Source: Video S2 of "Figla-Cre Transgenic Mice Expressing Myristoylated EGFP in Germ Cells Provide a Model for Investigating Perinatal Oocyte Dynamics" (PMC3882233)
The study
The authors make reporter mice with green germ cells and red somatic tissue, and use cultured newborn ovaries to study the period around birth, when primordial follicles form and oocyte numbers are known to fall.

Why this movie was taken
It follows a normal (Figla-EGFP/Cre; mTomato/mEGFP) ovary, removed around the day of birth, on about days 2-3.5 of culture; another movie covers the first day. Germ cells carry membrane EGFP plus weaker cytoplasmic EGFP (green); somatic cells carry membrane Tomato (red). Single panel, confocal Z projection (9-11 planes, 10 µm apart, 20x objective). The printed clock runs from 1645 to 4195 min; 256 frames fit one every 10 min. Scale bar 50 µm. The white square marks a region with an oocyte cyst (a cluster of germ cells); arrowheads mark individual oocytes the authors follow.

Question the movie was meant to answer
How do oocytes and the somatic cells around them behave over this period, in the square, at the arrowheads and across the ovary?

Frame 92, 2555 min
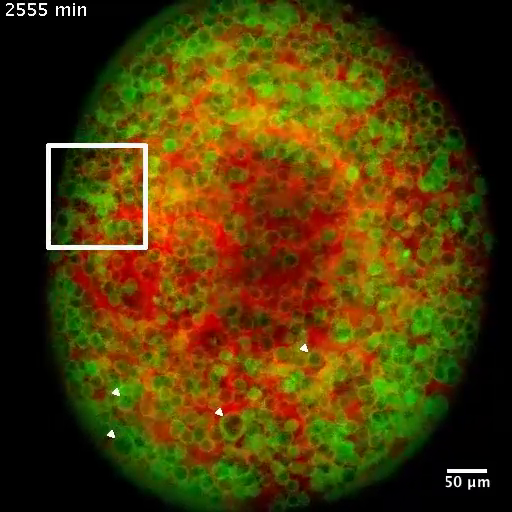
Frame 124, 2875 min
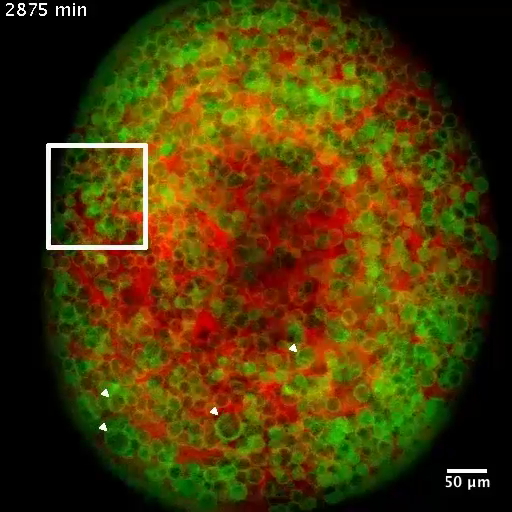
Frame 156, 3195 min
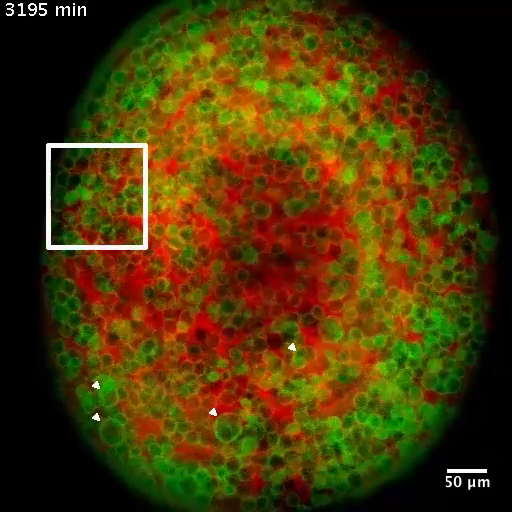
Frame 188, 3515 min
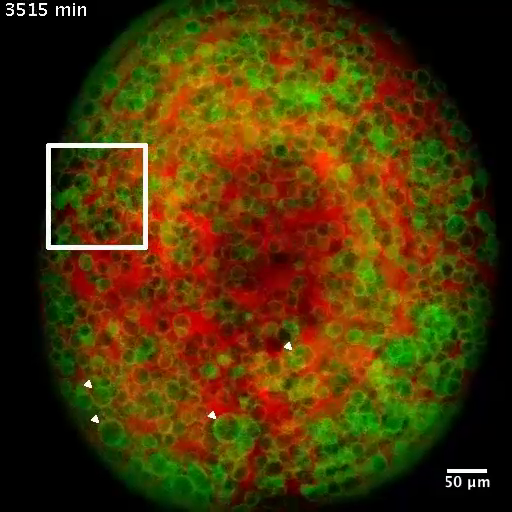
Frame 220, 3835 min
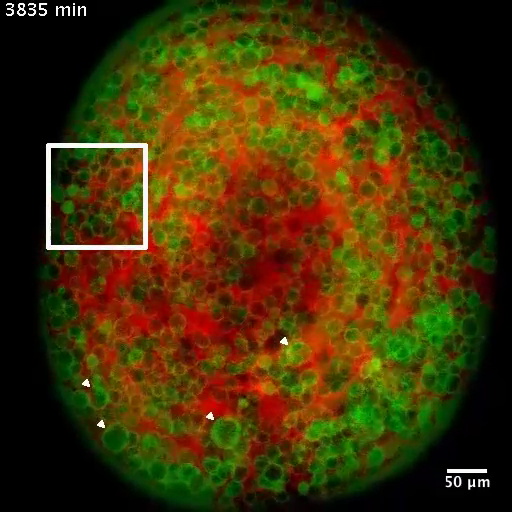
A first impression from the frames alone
One oocyte is far larger than its neighbours and widens slowly for about 30 hours. Frames: its ring is about 29 µm when it closes near 2375 min and about 34 µm at the end, while most neighbours are 15-20 µm. The rise is gradual, with no step. If the cell is a sphere cut at its widest point, volume rises roughly 1.6-fold (inference). Gradual widening fits growth or steady uptake better than one fusion event during the recording, but its initial size must come from something earlier. It could be a precociously growing oocyte, a product of earlier cyst-mate transfer or fusion, or a swelling cell.

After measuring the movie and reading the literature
One oversized oocyte slowly grows among smaller neighbours
In a cultured newborn mouse ovary one egg cell, already much wider than its neighbours, widens from about 29 to 36 micrometres over 30 hours, which fits an early-growing oocyte; the paper's legend marks it as one of four growing oocytes, and smaller neighbours may also widen late in the movie.

This is one oocyte in one movie, and its depth-resolved size cannot be measured from the projection. Within that limit the observation holds. A marked oocyte in the lower ovary forms a complete green ring by frame 74 and then widens from 28.5 to 35.7 µm in about 30 hours. An ellipse fit and a repeat tracking agree. If it is a sphere, its volume nearly doubles. A coarse ring detector gave only a 10% increase from two detections and missed the cell in five other frames.

It is clearly oversized: all 26 hand-picked neighbour outlines were smaller, 22.4 µm at most. It is less clear that its growth is special. Twelve smaller oocytes followed individually were flat, at a median of 16.2 µm, to frame 170 while the large one gained 16%. By frame 250 they too had risen 17%, though several late tracks jump or may switch cells. Late general growth or a shared optical change is not excluded. Of the other marked oocytes, one widened little before its ring disappeared within 40 minutes, one was measured at a single time, and one could not be followed reliably.

Growth is the best explanation. The paper's legend calls these cells growing oocytes, two of which become atretic, and its Conclusions mention oocyte growth. A newborn section in Fig. 2B already contains an oocyte of about 30 µm by eye, and seven-day cultures in Fig. 5B contain much larger ones. P5 ovaries are known to hold first-wave follicles with oocytes above 20 µm. Wave identity is inferred.

Swelling remains possible because the movie stops with the ring intact. A depth change surely contributes to appearance, since interior red falls and green rises; 10 µm sampling alone explains about 6% of diameter unless the equator began outside the stack. Fusion during the movie lacks support: as adjacent green cells fade around frames 188-208, diameter stays at 33.7-33.8 µm and interior green drops. Earlier fusion and small debris uptake, as reported by PMC12796176, cannot be tested; PMC13226715 instead favours autonomous expansion.

The normal first-day movie is too short for comparison and the null movies are unsuitable controls. All source figures were opened, and none plots this cell's growth. What is new is only a curve for an oocyte the authors had already marked as growing.

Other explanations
1. Swelling before atresia, about 10%. For: a marked oocyte of similar size loses its ring within 40 min and the legend says two become atretic. Against: this cell keeps a smooth ring to the last frame. The movie ends there, so later collapse is open.
2. Depth, focus or optical change as the main cause, about 10%. For: interior red falls from 102 to about 50 and green rises from 53 to 87, and smaller oocytes also appear wider late, which a shared optical change could give. Against: with 10 µm planes, missing the equator of a 29 µm sphere by at most 5 µm costs about 6% of diameter (calculation), versus 25%; neighbours are flat to frame 170 while this cell gains 16%. An equator outside the stack at the start is not excluded.
3. Uptake from neighbours or fusion as the main cause during the movie, about 5%. For: a green cluster beside it fades in frames ~188-208. Against: diameter stays 33.7-33.8 µm and interior green falls from 80 to 73-77 then. One event was examined; small debris uptake and fusion before frame 74 are untestable.
4. Several overlapping cells: under 1%; one closed ring moves as a unit, though red tissue overlies its upper part early.

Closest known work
Nearest: PMC3882233 (opened), the source, marks this same cell as growing; only its measured curve is left as new.
PMC12503487 (opened): about 278 wave 1 follicles at P5, oocytes over 20 µm, mostly medullary; same size difference, fixed tissue.
PMC13226715 (opened): live imaging of cultured ovaries, area up more than threefold and faster after cyst separation, read as autonomous expansion; earlier stage, smaller cells.
PMC12796176 (opened): live imaging in mTmG ovaries; surviving oocytes grow and engulf debris, and control oocytes reach 52.4 ± 4.8 µm at the equivalent of P11; uptake cannot be tested here.
PMC3900105 (opened): first-wave medullary follicles activated after birth; lineage tracing, no single-cell growth curve.
PMC12677636 (opened): multinucleated cysts as oocyte precursors; relevant only to fusion before the movie.

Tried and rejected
Automatic ring census: rejected, saturated at 250 objects near its smallest radius and found the known large oocyte in 2 of 7 frames. Neighbours flat throughout: my earlier reading, withdrawn after same-cell tracking gave +17% with weak late tracks. Lower-left oocyte contours near frames 188-192 and fits after frame 220: discarded, tracing failed or the ring was gone. One-step fusion as green neighbours fade: checked, not supported.

